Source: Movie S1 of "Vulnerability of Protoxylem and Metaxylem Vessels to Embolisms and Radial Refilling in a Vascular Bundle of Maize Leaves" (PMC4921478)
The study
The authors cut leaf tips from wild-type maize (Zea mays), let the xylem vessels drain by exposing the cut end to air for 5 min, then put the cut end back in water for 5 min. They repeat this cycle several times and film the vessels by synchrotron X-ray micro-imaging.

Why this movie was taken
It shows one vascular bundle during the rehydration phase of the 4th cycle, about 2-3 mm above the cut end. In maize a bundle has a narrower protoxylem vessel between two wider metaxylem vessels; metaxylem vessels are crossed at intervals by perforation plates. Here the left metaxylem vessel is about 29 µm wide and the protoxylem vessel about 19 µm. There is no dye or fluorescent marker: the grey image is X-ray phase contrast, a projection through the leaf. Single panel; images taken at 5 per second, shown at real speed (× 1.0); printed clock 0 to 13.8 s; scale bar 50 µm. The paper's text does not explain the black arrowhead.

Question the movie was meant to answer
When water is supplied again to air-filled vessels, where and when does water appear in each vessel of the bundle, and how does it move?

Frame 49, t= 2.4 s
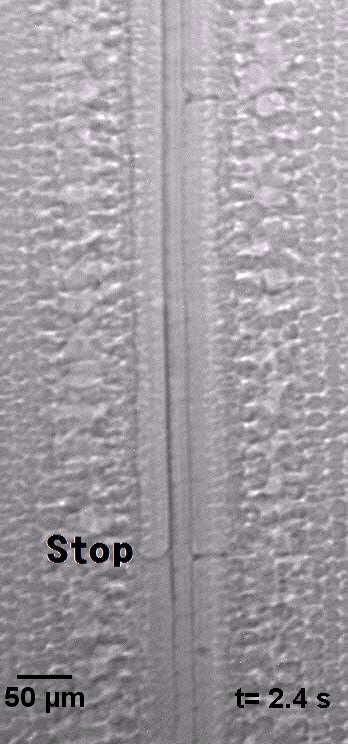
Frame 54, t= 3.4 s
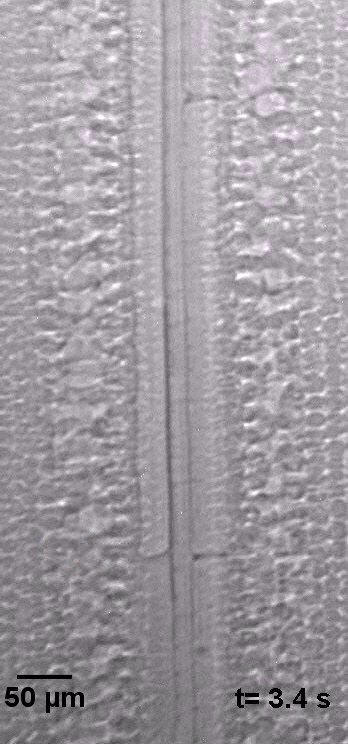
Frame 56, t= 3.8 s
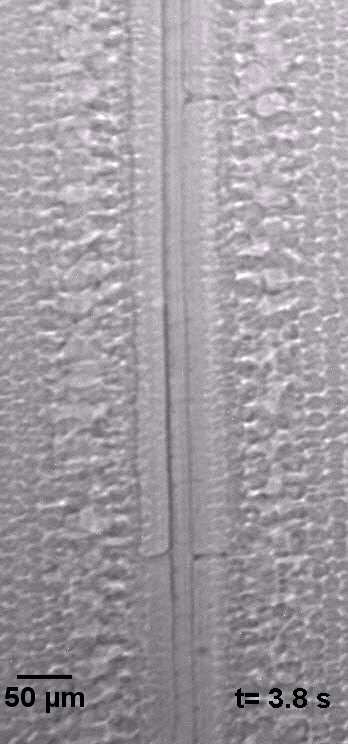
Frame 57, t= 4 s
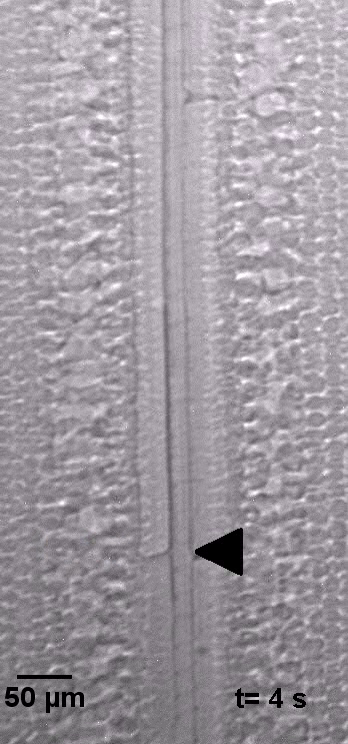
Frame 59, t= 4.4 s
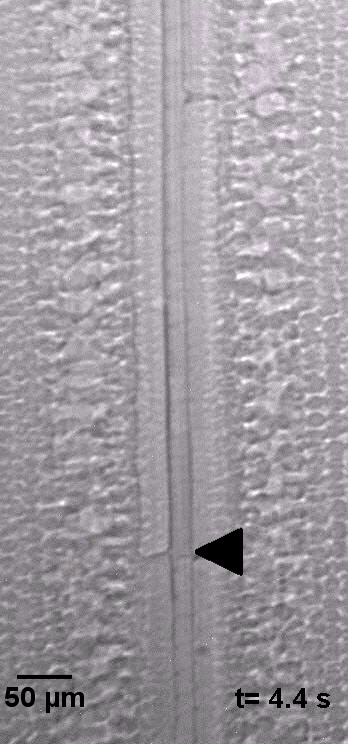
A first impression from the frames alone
Protoxylem begins to refill sideways while the metaxylem front is held at its perforation plate. Seen: the left meniscus reaches the plate at 2.4 s, moves no more than about 2 µm until about 4.8 s, then advances about 40 µm in 0.2 s. Within the hold, the protoxylem wall darkens at this level (from about 3.2 s) and the lumen is bridged at 4.2 s with no front arriving from below. The column then extends ahead of the metaxylem front. Inference: the plate rim pins the contact line, pressure below it rises, and water is diverted through walls or pits into the neighbour. The plate would then act as a valve that redistributes water within the bundle instead of only a resistance. The link to pressure is a guess from one plate.

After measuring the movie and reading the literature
Neighbour vessel refills while water front is stuck
In a drained maize leaf vein, water climbing one vessel stalls at a cross-plate and a separate water column opens in the vessel beside it, as the authors already report; whether the stall pushes the water across was not measured.

First, what could not be tested: no pressure was measured, the image is a projection, and arrest-free controls are missing. Whether a stalled front pushes water into its neighbour is therefore not shown here.

What is seen is clear. In this drained maize vein the left metaxylem front rises at about 25 µm/s, stops at a perforation plate from 2.4 to 4.8 s (under 3 µm of movement), then leaps about 42 µm in one frame. During the hold the protoxylem next door gains a separate column at 4.2 s, already about 97 µm long, with no front arriving from below in the lumen. The first reader's description stands.

It is also the source paper's main result. Its abstract, Figure 3 and Table 1 report and plot the event, and its Discussion gives the bypass interpretation and asks for a pressure probe. A later paper models the stop-and-acceleration and repeats the diversion idea as a conjecture.

Across the movies, 3 of 3 arrests in 2 bundles were followed by protoxylem growth: one here and two in Movie S2. Movie S3 cannot test it. I have no matching count during free advance, and the protoxylem does not switch off cleanly at release: here it keeps growing, and in S2 its lower end had nearly stopped about 5 s earlier, then moved slightly around release.

Other measurements also fit direct diversion poorly. In this movie the first darkening, from about 3.0-3.2 s, is on the protoxylem wall facing away from the stalled vessel, beside the other metaxylem's plate (about -12 grey levels; controls no lower than -2). It does begin after the arrest, which favours the stall as trigger. In S2 a faint spot near the future column darkens about 3.7 s before the arrest, but it lies in mid-lumen and one control zone beside the moving front reached a similar depth, so it is only suggestive. No bundle shows both features. In S2 the column opens about 110 µm above the stalled plate. Later fronts tend to step together (r = 0.73), but the rank correlation fails without the three largest steps (p = 0.09), and uneven frame timing could cause it.

Verdict: a real event, already in the source paper; mechanism plausible, not tested. What is left is one bundle with far-wall wetting. Tomography of several bundles before and during arrests would settle the route.

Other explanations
1. Water from surrounding tissue, wall films or the right side, with the stall coincident or permissive (about 30%). For: a, b and d above. Against: 3 of 3 arrests followed by Px growth; no change in right Mx lumen; S1 wetting starts after arrest.
2. Shared supply-pressure pulses as the driver (about 10% as trigger). For: after release Mx and Px steps coincide (r=0.73 at zero lag; r=0.62 without the three largest, but Spearman then 0.28, p=0.09; all steps Spearman 0.43, p=0.005). Against: the Px bursts at 4.2 s with the Mx still. Dropped or uneven frames could produce the same coincidence.
3. A thin water path from below in the Px, unseen in projection (about 15%): no change below y 600, but a steady pre-existing film would not show. Can overlap with 1.
4. Image artefact (<2%).

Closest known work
Nearest: PMC4921478 (opened, the source): same event, same reading, ten bundles studied; lacks only the wall side and the faint pre-bridging signals.
PMC6331423 (opened passages): stop-and-acceleration at a mesh in an artificial channel, with Laplace-pressure theory; repeats Hwang 2016's conjecture that plates hinder axial flow and raise local pressure to enable radial refilling. No neighbouring vessel.
PMC4263702 (opened passages): plates as 'hydraulic valve'; stoppage 28.9% of refilling time in maize; no neighbour filling in the passages read.
PMC4861012 (opened passages): embolism in intact maize; protoxylem thought to aid refilling, citing Canny 2001. PMC2710191 (Lee & Kim 2008) could not be opened.
Left as new: far-wall darkening in 1 bundle and a suggestive pre-arrest spot in another.

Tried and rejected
Dropped after checking: the claim that wetting precedes the stall as a general rule (S1 site flat before arrest), and that S2 also shows the far wall (its spots are at x 151-156, where the column later fills mid-lumen, walls near 146 and 163). The S2 second spot at f135-145 (-5.9) is barely beyond the wider null (-4.7 to -5.2). S2 zone y 500 at f152-158 (-7.7) exceeds all other zones (-5.7 or weaker; the next two, y 460 and 480, adjoin the opening site), but at f158-164 a Px zone at y 560, beside the moving Mx front, reaches -7.0, so it is suggestive only. Broad S2 boxes showed nothing beyond controls. Second S2 hold: no clear precursor before about f286. Right Mx being air-filled is not proven. Drift and contrast artefacts rejected.

